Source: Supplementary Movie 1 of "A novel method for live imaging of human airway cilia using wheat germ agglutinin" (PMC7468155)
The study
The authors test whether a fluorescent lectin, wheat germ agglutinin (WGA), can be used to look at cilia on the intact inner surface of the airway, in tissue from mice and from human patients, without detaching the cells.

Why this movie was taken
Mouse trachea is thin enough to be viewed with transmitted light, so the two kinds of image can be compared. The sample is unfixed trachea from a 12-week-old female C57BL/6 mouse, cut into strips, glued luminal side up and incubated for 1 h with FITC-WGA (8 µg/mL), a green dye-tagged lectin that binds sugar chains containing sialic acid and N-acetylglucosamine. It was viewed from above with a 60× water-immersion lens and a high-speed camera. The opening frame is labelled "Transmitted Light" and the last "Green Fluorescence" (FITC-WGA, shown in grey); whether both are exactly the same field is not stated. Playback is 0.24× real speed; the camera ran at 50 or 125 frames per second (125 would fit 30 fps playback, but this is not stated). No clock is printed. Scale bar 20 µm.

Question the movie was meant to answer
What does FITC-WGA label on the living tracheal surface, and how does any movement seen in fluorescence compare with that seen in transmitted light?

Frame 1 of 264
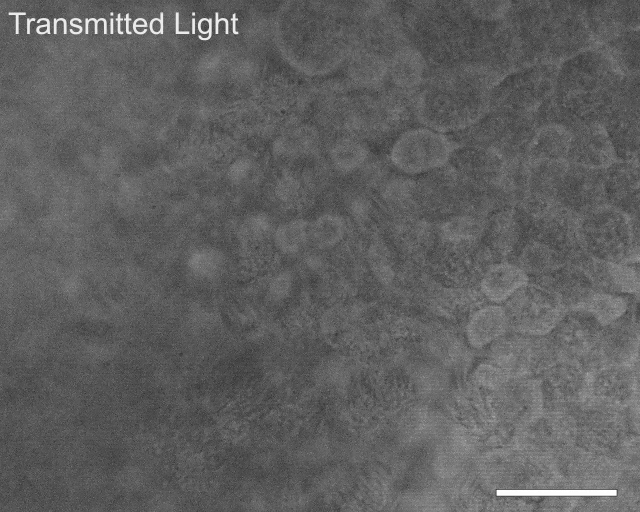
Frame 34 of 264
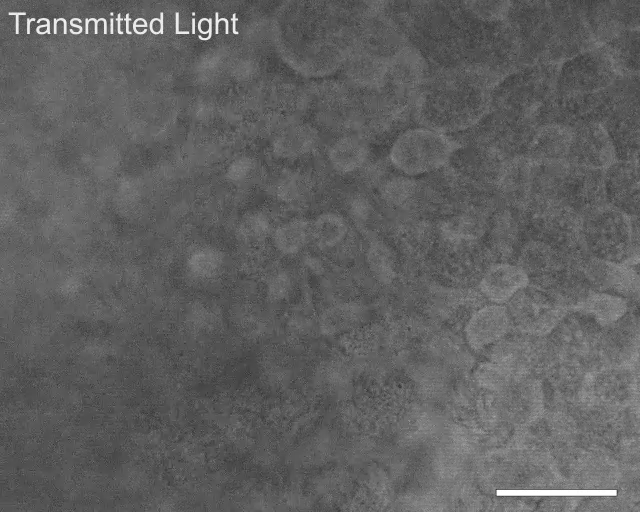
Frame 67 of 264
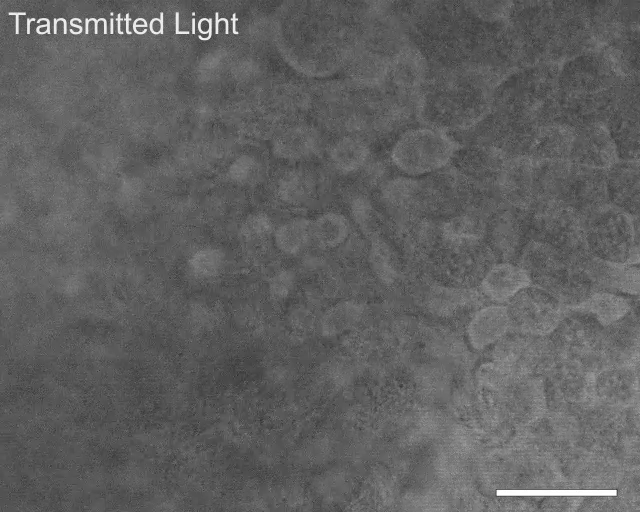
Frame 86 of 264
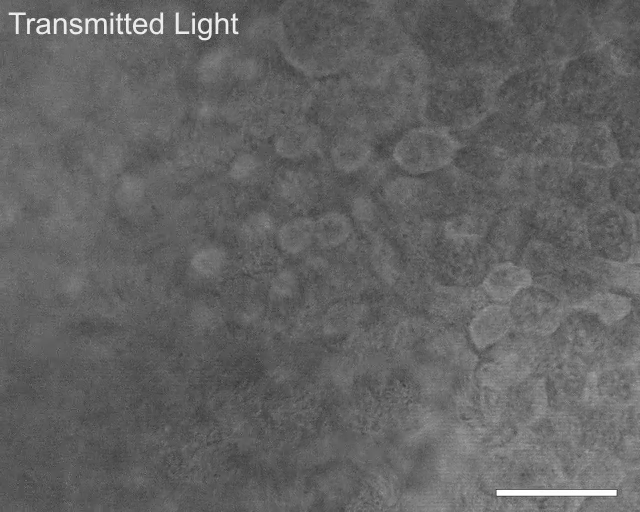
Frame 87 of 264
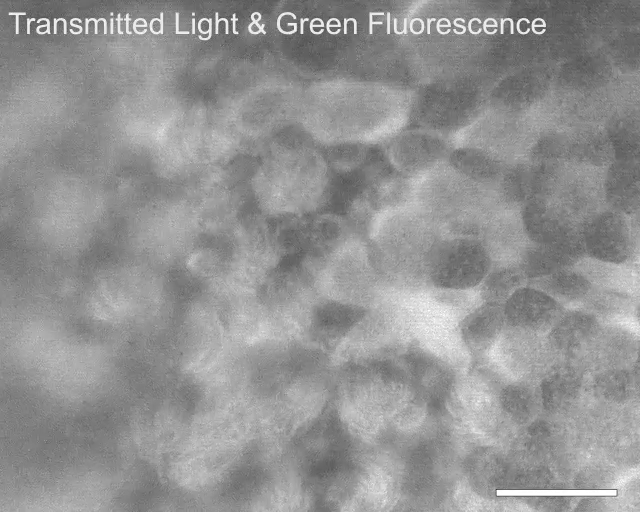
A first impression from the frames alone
Neighbouring ciliated cells keep their own different beat rates, and the differences recur in all three views. Seen in frames (notes 3, 7, 9-11): one tuft cycles in about 9 frames, most patches in 11-13 and the dark-centred cell in about 7. The same place keeps its rate when transmitted light gives way to combined and then fluorescence imaging. Cells with different rates cannot hold a fixed phase relation over the whole field. Established: airway cilia are coupled through fluid and form local metachronal order, and beat rate responds to calcium, cAMP, temperature and load. Inference: coupling between these cells is too weak to entrain them, perhaps because non-ciliated apices separate the tufts, or because calcium, mucus load or cutting damage differs by cell. The segments are short, so only 6-12 cycles per view support each rate.

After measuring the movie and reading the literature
Neighbouring airway tufts beat at different rates
In one piece of mouse windpipe, patches of beating cilia a few micrometres apart ran at different rates, and most of the same differences came back when the field was filmed in three kinds of light.

What could not be tested comes first: no calcium, cAMP, mucus, unstained control, long recording or cell outline exists here, so the cause is open, and 'keep' means three clips of under a second each (assuming 125 fps) at unknown intervals.

The airway surface is a patchwork of ciliated and other cells. If fluid coupling were strong, neighbours would share a beat. In this field of mouse trachea they do not. The dark-centred cell cycles every 6.5 frames, the patch beside it every 7.9, the tuft above the paired apices every 9.1-9.7 and the flank of the central gap every 11.8, as the first reader judged by eye.

I drew same-rate patches on the fluorescence clip alone and measured them in the others. Of 57 clear differences between neighbouring patches, 56 repeat in combined light, 50 in transmitted light and 50 in both; shuffling gives about 18. Of 57 patches, 43 hold one rate in all three clips. Of the 14 that fail, seven are unreadable in transmitted light, and the rest partly disagree. Whole maps correlate at 0.86-0.93, displaced maps far less. The clips share a field but no frames. Shake is small in two clips, transmitted light drifts, and one box lies near a compression harmonic, but most do not. Movie 4, which shakes as a whole, returns one rate, so the method does not invent patches. Human Movies 2 and 3 show recurring patches between halves of a clip.

So local patches have different rates and slip in phase; locking fades by 10-15 µm. That coupling does not entrain this field is supported. Why is not. Rate steps favour lectin-poor gaps beyond a shifted-map null, but gaps are also cell edges, and 29% of gap-free pairs 7-10 µm apart also differ. Lectin brightness does not predict rate, yet all clips are of stained tissue.

The source paper notes differing beat timing in close cells, calls it metachronal, and gives mean rates only; its five figures and legends contain no rate map. Stable rate patches with local synchrony are described in zebrafish nose, with similar heterogeneity in brain, and per-cell rate heat maps exist for mouse trachea, though wild type is there called mostly in unison. What remains new is this counted example in one mouse tracheal field under three illuminations: sound, modest, and a new case of a known kind.

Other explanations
1. Harmonics of one shared rate (0.02). Against: 0.153, 0.126, 0.107 and 0.085 are not simple multiples of a resolved fundamental; phase slips are steady.

2. Compression, flicker or shake (0.03). For: spikes every 30 frames and one box near 0.100. Against: most rates are off that comb, shake is tiny in two clips, and real shake in Movie 4 gives one uniform rate.

3. Aliasing (0.05). For: the camera rate is not stated for this movie. Against: 125 fps gives the paper's mean rate. Aliased rates would still have to differ between places.

4. Rates that wander and average out (0.2). For: each clip lasts under 0.8 s at 125 fps, the intervals and order are unknown, and 7 readable patches changed between clips. Against: 50 of 57 neighbour differences recur. Only longer recordings can settle it.

5. Uneven lectin load or light damage as cause (0.15). For: the paper reports about 15% slower beating after staining. Against: no relation of rate to WGA brightness. Every clip was taken on stained tissue, so this is not excluded.

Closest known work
Nearest: PMC9940908 (opened passages), zebrafish nose and adult brain. Beat rate is heterogeneous but in patches, the nose map is stable over 10 min, single cells match their patch, and coherence drops by about 20 µm in the nose (30 µm in brain). Same: repeatable rate patches with local synchrony only. Differs: species, organ, far longer records. Left as new: the same pattern counted in one lectin-stained mouse tracheal field under three illuminations.

PMC8008965 (opened passages): mouse trachea, beat-rate heat maps following individual cells through a cGMP analogue. It says most wild-type cilia 'beat in unison with a consistent frequency' (9.8 +/- 0.84 Hz). Same tissue; differs in stressing uniformity.

PMC11870595 (opened passages): mouse brain ventricle, coordinated motion 'albeit with varying CBF across the field'.

PMC8827335 (opened passages): tracheas of six species, disordered wave field, area-averaged rate.

PMC12566158 (opened passages): mouse trachea protocol, rate counted per cell; no neighbour map seen.

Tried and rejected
Common slowing between clips: some boxes slow by 2-8%, but the tile median ratio is 0.98-0.99 with the full-span interval reaching 1.00 and clip order is unknown; not claimed. Rate vs brightness or amplitude: no relation. The raw gap correlation was confounded by distance and redone. Movie 3's half-to-half match of 0.998 came from a replay and was redone. Movie 4's uniform rate is shake. Peaks slower than about 17 frames were left out of the neighbour count. Tiles and patches are not independent cells.

